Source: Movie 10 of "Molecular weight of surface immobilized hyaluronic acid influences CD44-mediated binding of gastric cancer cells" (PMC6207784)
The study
The authors coat tissue culture polystyrene (TCPS) with a layer of poly-L-lysine (PLL) and then hyaluronic acid of one of three molecular weights (6.4, 752 or 1500 kDa). They compare how two human gastric cancer cell lines, AGS and MKN45, behave on these coatings and on controls without hyaluronic acid.

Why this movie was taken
It belongs to the single-cell motility assay, with one movie per cell line and surface. This one shows MKN45 cells on bare TCPS, the uncoated control. It is a single greyscale panel that looks like transmitted light; no fluorescent marker is mentioned for this assay. The methods give a 40X inverted microscope at 37 °C and 5% CO2, one image per minute for 60 min. The file seems to hold more distinct frames than that (about 91), so exact timing is unsure. No clock or scale bar is visible, and the time since seeding is not stated.

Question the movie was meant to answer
How much, if at all, do individual MKN45 cells move on uncoated plastic over the recording?

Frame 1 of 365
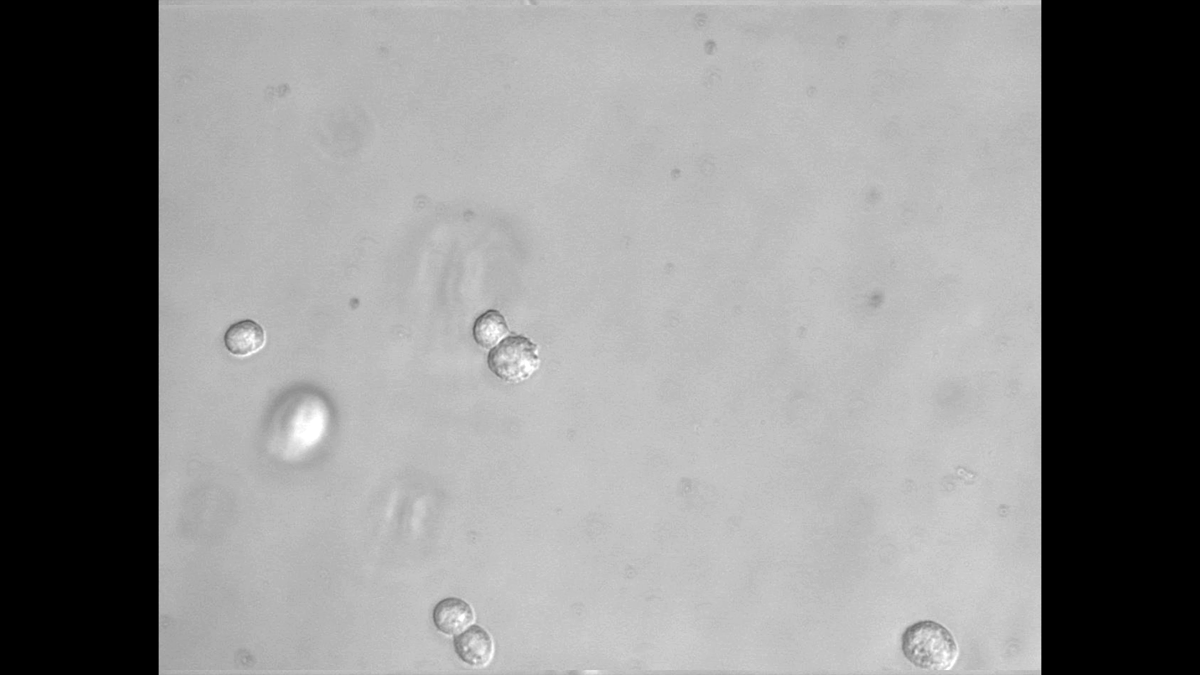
MKN45 cells come from a poorly differentiated human gastric carcinoma, and in routine culture they attach weakly, many staying round or floating. To crawl, a cell normally grips matrix proteins through integrins, pushes out an actin-driven lamellipodium and pulls its rear forward with myosin. Bare TCPS offers no hyaluronic acid for receptors such as CD44, only whatever proteins adsorb from the medium or are laid down by the cells. This control therefore tests how far the cells move without the coating.

At the start, none of the six in-focus cells has visibly spread or polarised: two are alone and four sit in two touching pairs, all compact and rounded, with no lamellipodium or trailing tail. Cortical tension probably outweighs adhesion to the plastic, although recent seeding could give the same shape. The larger cell of the central pair has a rough, knobbly edge, which may be small blebs or attached debris. The pairs could be sister cells or chance contacts; one frame cannot show whether they adhere to each other. A blurred bright body near the left single cell lies out of focus and is probably a cell floating above the plastic. Whether the round cells are anchored or merely resting there must come from their later positions.

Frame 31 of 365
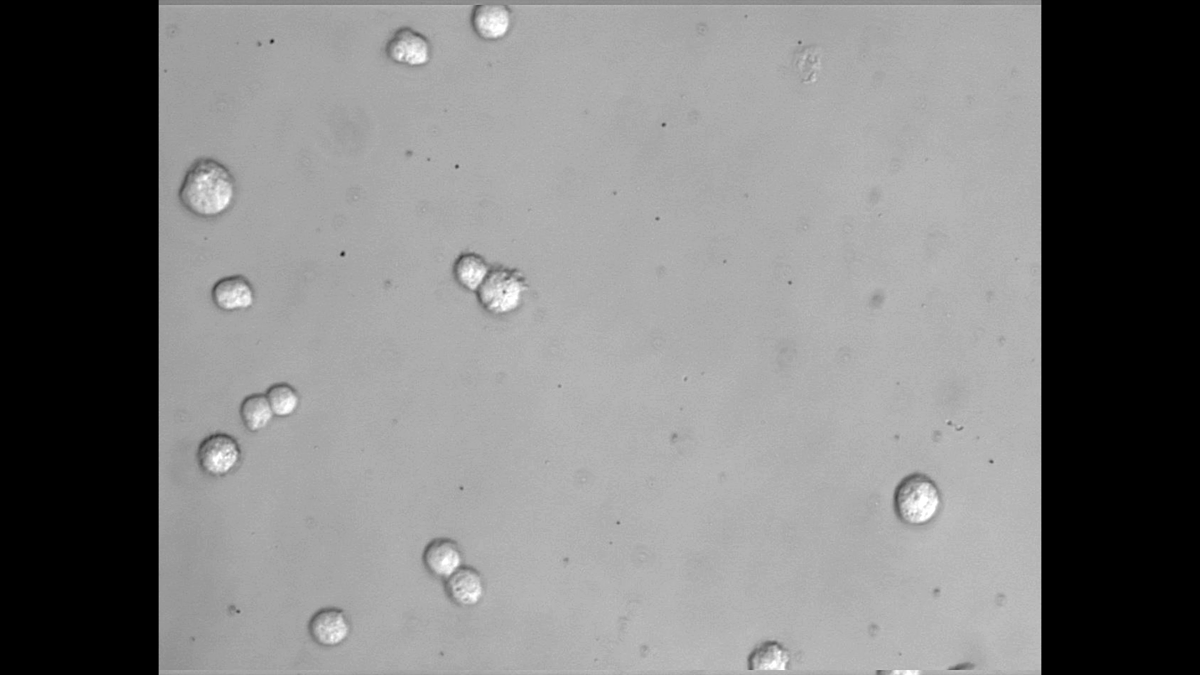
The MKN45 cells are still settling onto the plastic, and most of their displacement looks passive rather than crawling. New round cells and a doublet come into view, and near the upper edge a blurred body is replaced by a sharp cell, probably the same one sinking into focus, which fits the earlier reading of a floating cell.

Small debris shifts in one common direction, so that shared movement is probably stage or dish drift. The original left single cell moves almost exactly with it, so it stays put relative to the plastic. The far-right cell moves about two diameters beyond the drift, quickly at first and then slowly, while the newly arrived left doublet travels farther. Both stay round without a lamellipodium, suggesting that flow carries weakly attached cells.

That doublet moves and turns as a unit, so its cells are probably stuck together, by an adhesion this movie cannot identify. The larger central cell's rough edge now bears fine projections, perhaps filopodia or clinging debris, but it has not spread.

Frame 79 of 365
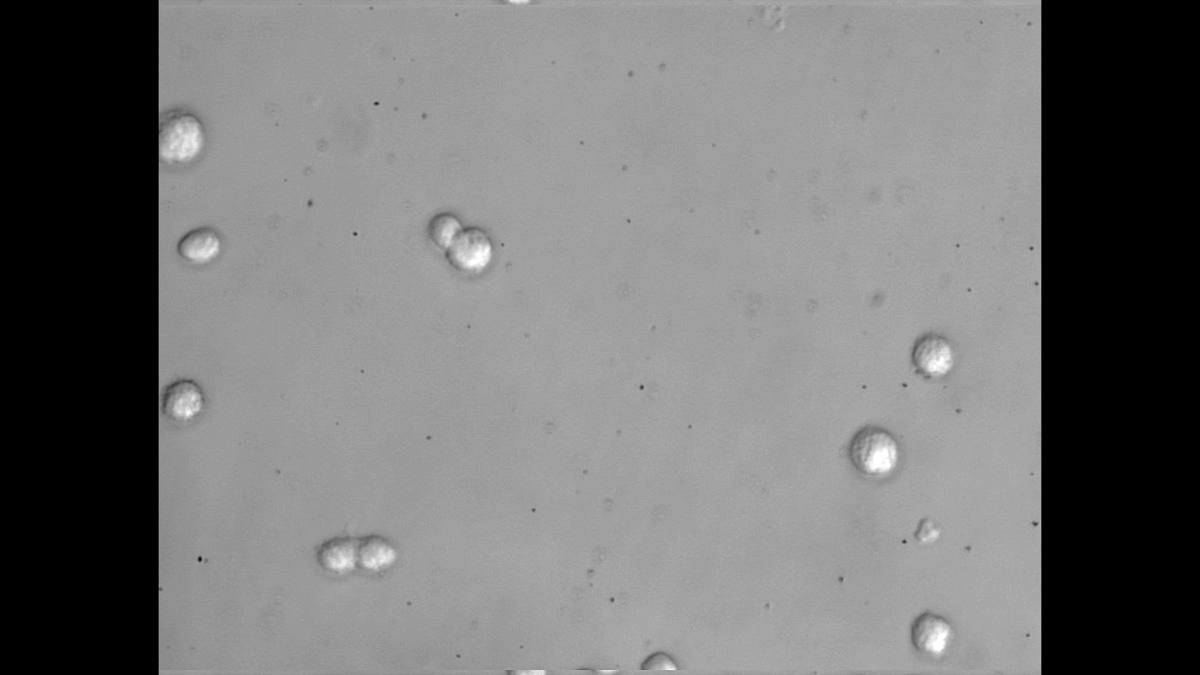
The MKN45 cells split into two groups on the plastic: some are held in place, while others are still swept along. Relative to the settled debris, the left oval cell and the round cell below it barely shift. The far-right cell, which travelled earlier, now almost keeps to that drift. Its slowing fits a first, weak hold on proteins adsorbed to the plastic, although fading flow could look the same.

Other cells keep moving, mostly leftward. The left doublet and the lower-left single cell leave view, and the lower doublet travels more than one cell diameter, rotating and then partly turning back. Both its round cells stay joined without a lamellipodium, so it is probably drifting or rolling rather than crawling. A small fragment, probably cell debris, also enters fast and then slows, showing that such motion needs no motility machinery.

In the central pair, the larger cell loses its projections and the two cells sit slightly closer, perhaps through stronger contact or a tilt. Retracted protrusions or shed debris could explain the smoother edge.

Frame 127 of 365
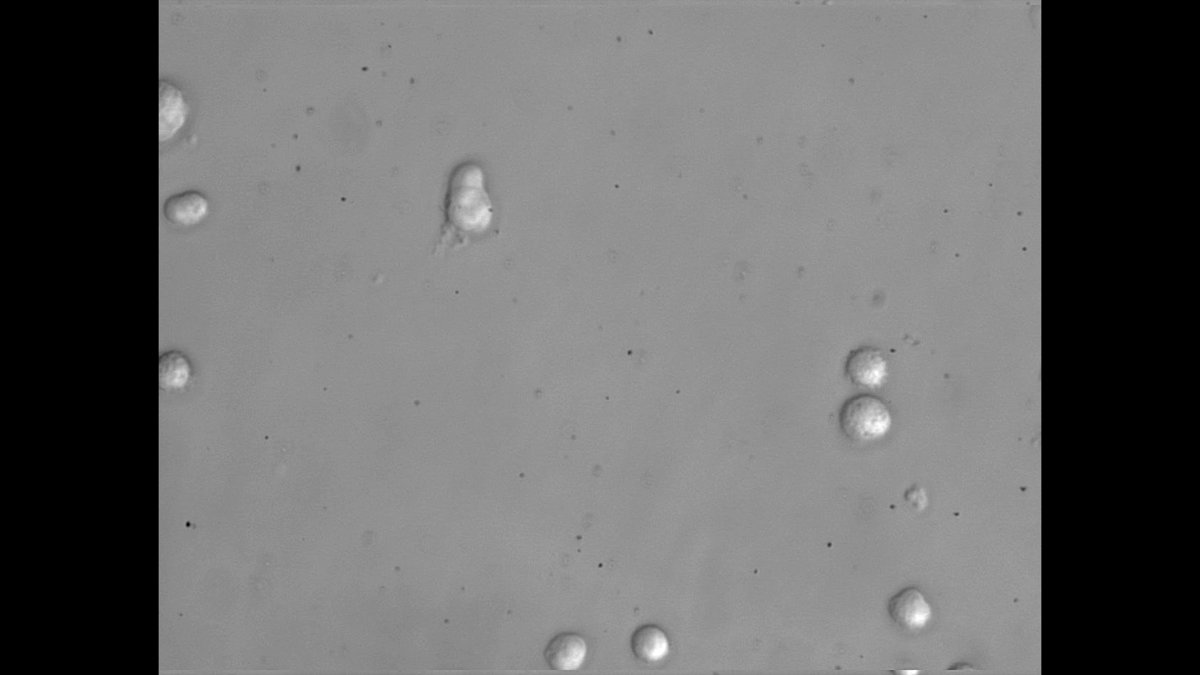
The MKN45 cells still show no clear crawling, but one drifting cell meets an anchored neighbour and the central pair begins to reshape. Relative to settled debris, the upper of the two close right-hand cells moves about 1.5 diameters, quickly at first, then pauses beside the larger cell, which hardly shifts. It remains round and passes over specks already lying on the plastic, leaving them in place, so its underside shows no sign of dragging on the surface. The lower doublet is swept out of view in a similar direction, so flow probably carried both. The cell may have paused because it met its neighbour, gripped the plastic or felt weaker flow; adhesion between the two is unproven.

In the central pair, the smaller cell swings around the larger one and overlaps it more, while a lobed, fraying extension appears and lengthens from the larger cell. The pair shifts slightly against the drifting cells' direction, so flow alone explains it poorly. The extension could be blebs or an irregular actin-driven protrusion, but sticky debris streaming with the flow would look similar. The left cells remain nearly fixed and unspread.

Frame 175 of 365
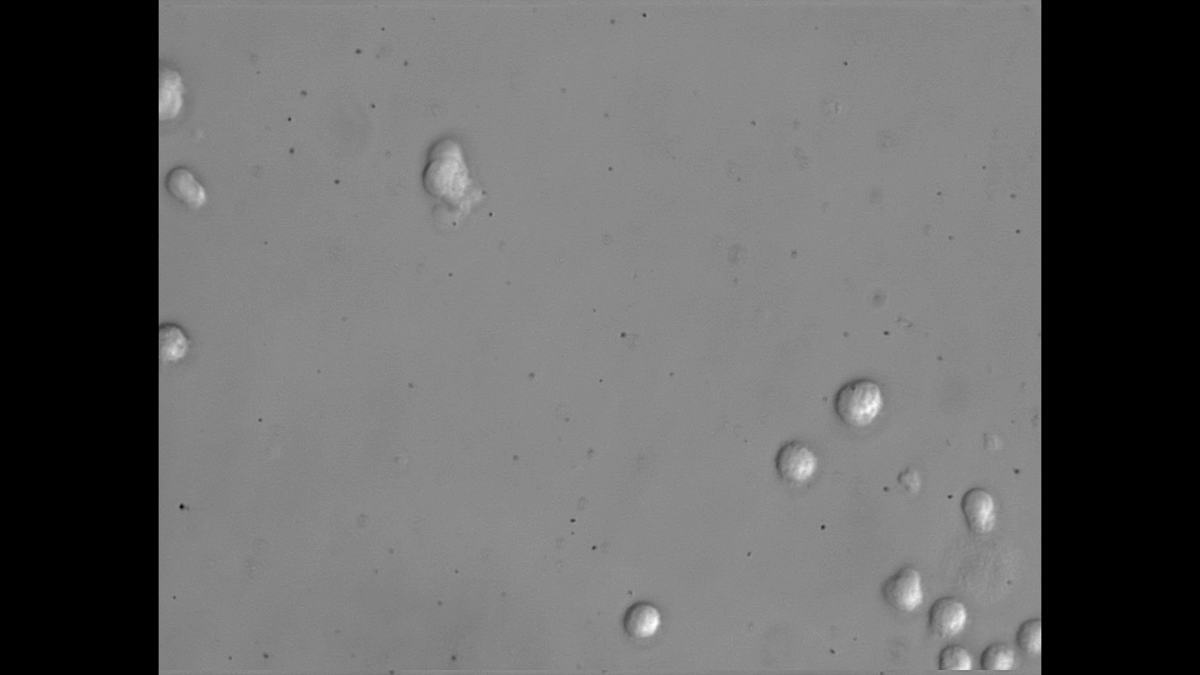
The MKN45 cells remain a mix of anchored and loosely carried cells, and the contact on the right proves temporary. The smaller cell slides around its anchored neighbour, slowly then faster, and separates, ending about three diameters from where it was relative to settled debris. It stays round throughout, so neither the contact nor the plastic held it firmly. More round cells arrive farther right and another is swept out below, which fits flow, while several neighbours keep their places. With one elongated newcomer comes a pale, granular sheet wider than a cell; the two move together and slow together. It is probably membrane left by a ruptured cell, although a thin veil of that newcomer is possible.

The left oval cell pivots roughly 45 degrees almost on the spot, as if tethered at a small patch of its surface.

In the central pair, the frayed extension shrinks and the cells overlap more, then a lobed, pale extension appears on another side. Such turnover suggests blebbing or unstable protrusions more than streaming debris, although rotation of the pair could also reposition attached material. The pair shifts less than a cell diameter, so this activity produces little net movement.

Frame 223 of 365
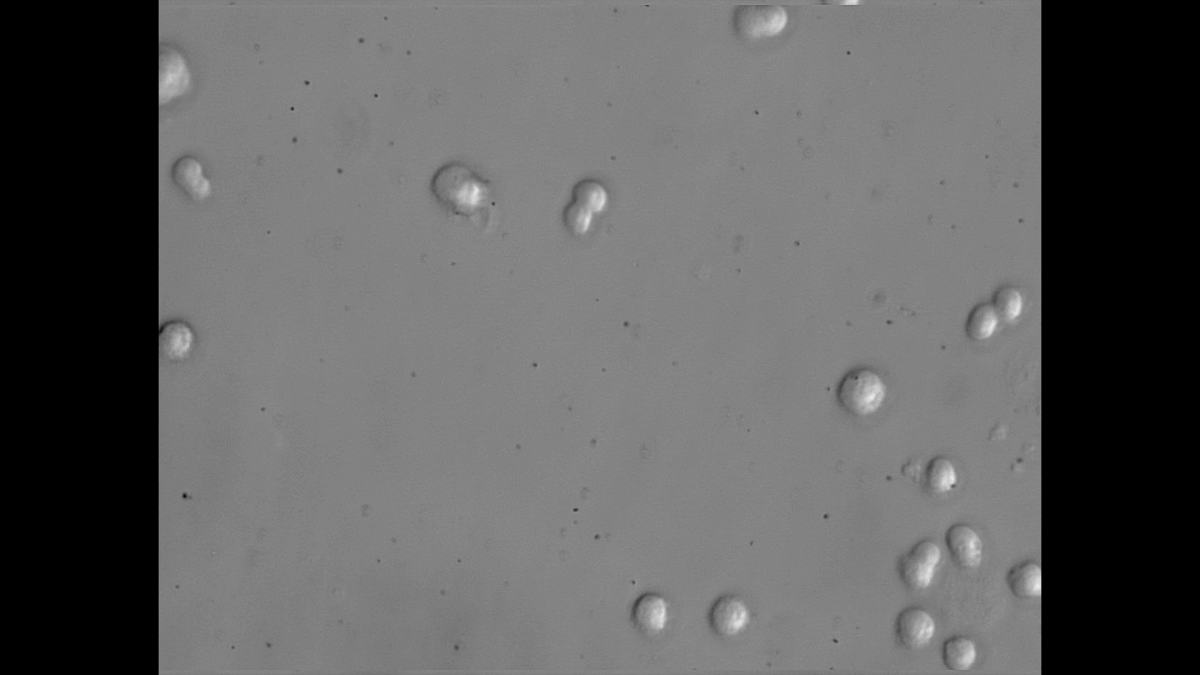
Loose MKN45 cells keep arriving from suspension and being carried, while anchored neighbours hold their ground, so passive transport still accounts for most displacement. A blurred body right of the central pair is followed by a sharp doublet nearby that soon slows, probably the same doublet sinking onto the plastic. Other round cells and a pair enter from the right.

The cell that left its large neighbour travels about four more diameters relative to settled debris, in bursts separated by a near pause. It stays round, without a lamellipodium, so weak contacts may repeatedly catch and release, although uneven flow could do the same. The large neighbour and the lower single cell barely shift.

In the central pair, the smaller cell swings around and overlaps its partner further, and the pale extension shrinks to a thin remnant. This compaction suggests stronger cell–cell contact or simply tilting.

The left oval cell now shows a waist: it may be an overlapping doublet turning into view, a large bleb or a dividing cell.

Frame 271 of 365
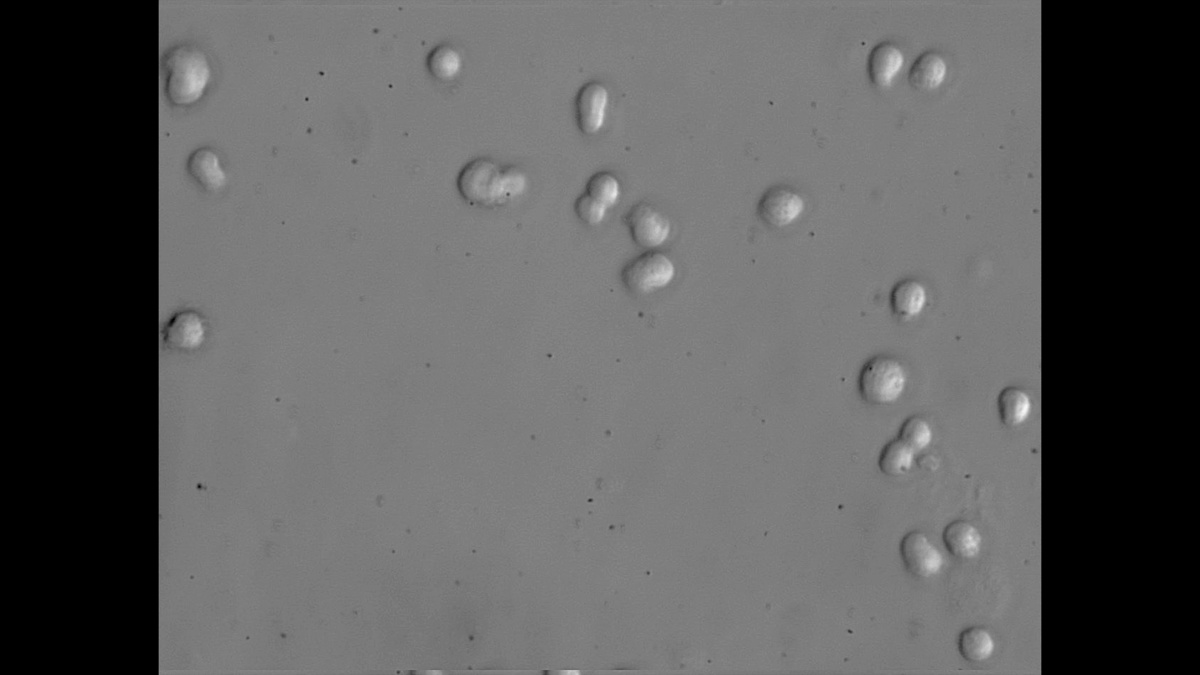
Fluid flow still drives most MKN45 travel, but attachment to bare plastic also looks reversible. Newly arrived cells and doublets follow similar paths, with no visible lamellipodium. One lower cell nearly holds its place, then leaves view late in the interval, suggesting that a weak bond gave way. Conversely, the doublet that had sunk beside the central pair now barely shifts relative to settled debris, as do the large right-hand cell and the left oval cell.

The right-hand doublet sweeps past the large cell, turning as a unit, then slows sharply just beyond it. Transient adhesion or slower fluid around the neighbour could explain this.

The central pair reopens: its smaller cell moves out beside the larger one and the thin remnant disappears from view. The earlier overlap was therefore probably tilting rather than lasting compaction; the two stay joined. The left oval cell's waist becomes shallower instead of pinching through, which weakens the division reading.

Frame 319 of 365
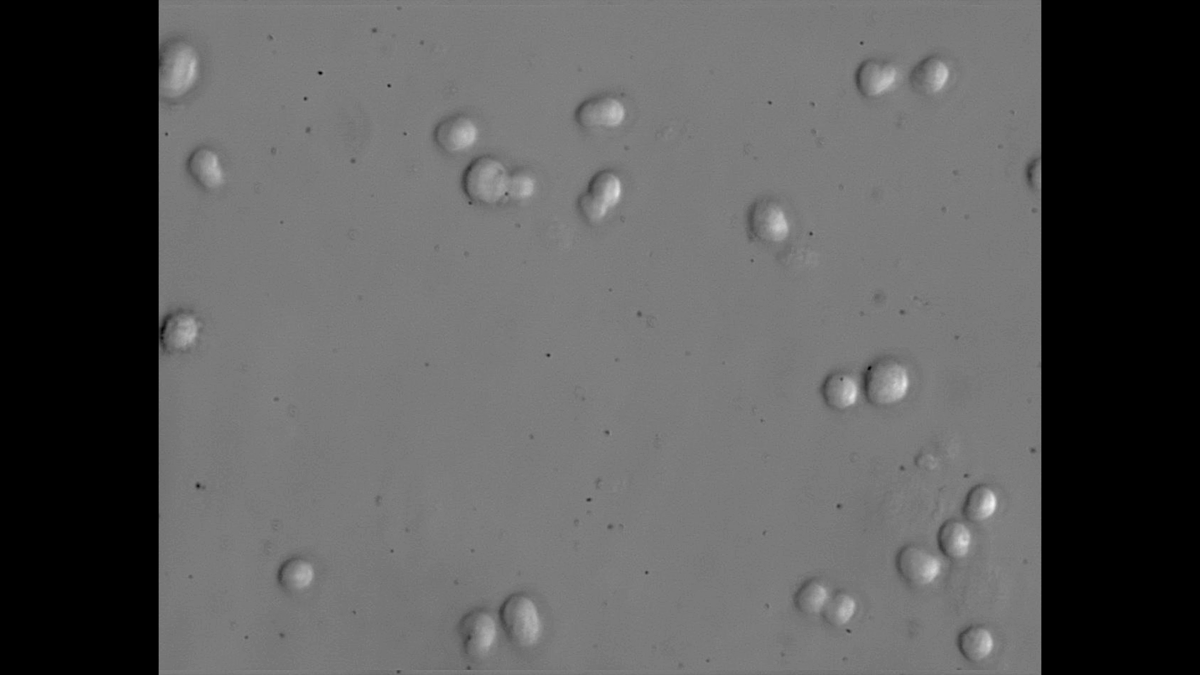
Weak, reversible attachment combined with passive transport still explains MKN45 travel best. The settled debris is almost still this time, so the movement is relative to the plastic. The doublet that had slowed just below the large right-hand cell holds its place for about half the interval, then moves off by roughly five cell diameters. This fits a transient bond giving way, though a local change in flow could also free it.

Capture near neighbours continues. One round cell moves up to the large cell, slides around it and then nearly stops at its side, and the far-right cell halts beside two stationary cells, forming a row. Adhesion is possible, but sheltered flow could act similarly. Another newcomer is deflected sideways on reaching the central pair and nearly stops there.

A lone round cell travels farthest, about twelve diameters in eight minutes, with a brief near stop. Two large cells travel about nine diameters together while turning. Both move downward and somewhat left, without lamellipodia. At up to nearly two diameters per minute, the lone cell is probably too fast to be crawling. The upper oval cell pivots nearly 90 degrees almost on the spot, consistent with a small tether. The central pair stays joined, and the left oval cell shows no deepening waist, so there is still no sign of division.

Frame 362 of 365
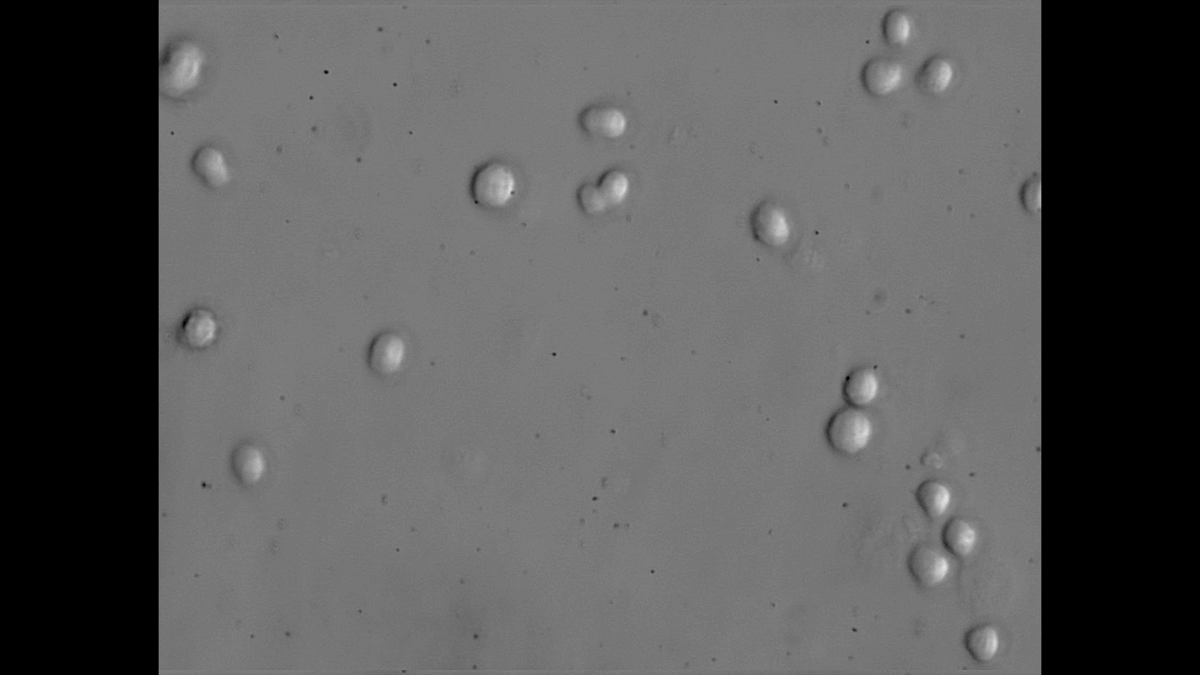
Even long-held MKN45 contacts and anchorages now fail, while no cell spreads or crawls. Settled debris barely moves, yet loose cells still travel downward and somewhat left, and the carried doublet and pair leave below. Loose cells have kept to this general heading for most of the recording, so continued flow explains it better than a new direction of push.

The large right-hand cell, held nearly in place for about 55 minutes, swings abruptly about 1.3 diameters to the far side of its smaller neighbour, then creeps; specks beside it keep their places on the plastic. In the lower row, the top cell rolls about one diameter around the next and then holds, now tapering toward its neighbours, perhaps stretched by a small contact. Flow against a cell–cell bond could produce both.

In the central pair, the smaller cell separates after nearly an hour of contact, then widens into a faint blur beside its partner and fades. That sequence favours lifting out of focus off the plastic over lysis, and the larger cell stays behind. A nearby round cell also escapes over five diameters. Conversely, a newcomer stops beside the upper-right cells. The rough left-edge cell shifts about a third of a diameter sideways to this flow, mostly within two minutes, after a smaller shift the opposite way; active movement is possible but unproven.

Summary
The file holds 61 distinct images, which matches one per minute for 60 min, so frames 79, 175, 271 and 362 fall near 13, 29, 45 and 60 min. A crawling cell must grip its substrate, spread and pull itself forward. No MKN45 cell visibly completes that sequence on bare plastic: the cells stay compact, without a clear lamellipodium. Their movement instead seems to reflect weak, reversible attachment set against probable fluid flow.

Early on (frames 1–79), cells settle from suspension; some hold their place on the plastic while others are carried, at first upward and then mostly leftward. From about frame 79 to the end, loose cells move mainly downward with a leftward part. Around frames 127–175 the central pair loses one frayed extension and puts out another, and a cell beside the large right-hand cell slides past it and leaves. By frames 223–271 more cells and doublets arrive, several pausing near neighbours. From frames 271–362, with settled debris nearly still, loose cells travel several diameters. The large right-hand cell, held for about 55 minutes, then swings past its neighbour, and the central pair's smaller cell separates and blurs away, probably by lifting off.

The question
Largely answered. Anchored MKN45 cells barely move: relative to settled debris, the left oval cell and the rough cell below it end within about a third of a diameter of their frame 79 positions (compare 79, 175, 271 and 362). The central pair's larger cell ends about half a diameter away. Loose cells travel several diameters, up to about twelve in eight minutes by frame 319, but their round shape, shared directions and abrupt stops favour passive transport. I saw no convincing crawling. Small active steps, such as the rough cell's late shift, cannot be excluded. Uncorrected tracks would overstate motility because the field also drifts, by about 3.5 cell diameters in all and mostly in the first half. In the companion movie of MKN45 on poly-L-lysine, several pairs hold their places for most of the hour while other cells leave or arrive, so a loose fraction is not peculiar to bare plastic. Without a scale or a flow measurement, absolute speeds and the force on the cells remain unknown.

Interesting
1. Drifting cells repeatedly pause beside neighbours or on the plastic, then move off (frames 127–319). Short-lived bonds could catch and release them, through unknown molecules. The pauses are clear, but adhesion is only moderately likely because neighbours also slow local flow. Controlled flow, inert beads as a comparison, and integrin or cadherin blocking could separate these causes.

2. Oval cells pivot almost on the spot (left cell by frame 175, upper cell by 319), suggesting a small attachment patch. I am moderately confident in this. Interference reflection or TIRF microscopy, with labelled paxillin, could locate the contact.

3. The central pair's larger cell bears a changing, frayed extension (frames 97–223), and its smaller partner blurs away by frame 362. Blebbing, injury or trapped debris could explain the extension, with low confidence in any one. Detachment is the likelier cause of the loss, because the cell separates and defocuses rather than leaving a remnant in place. Membrane and actin markers, annexin V and a viability dye, and myosin inhibition would help, with focal stacks to follow the missing cell.

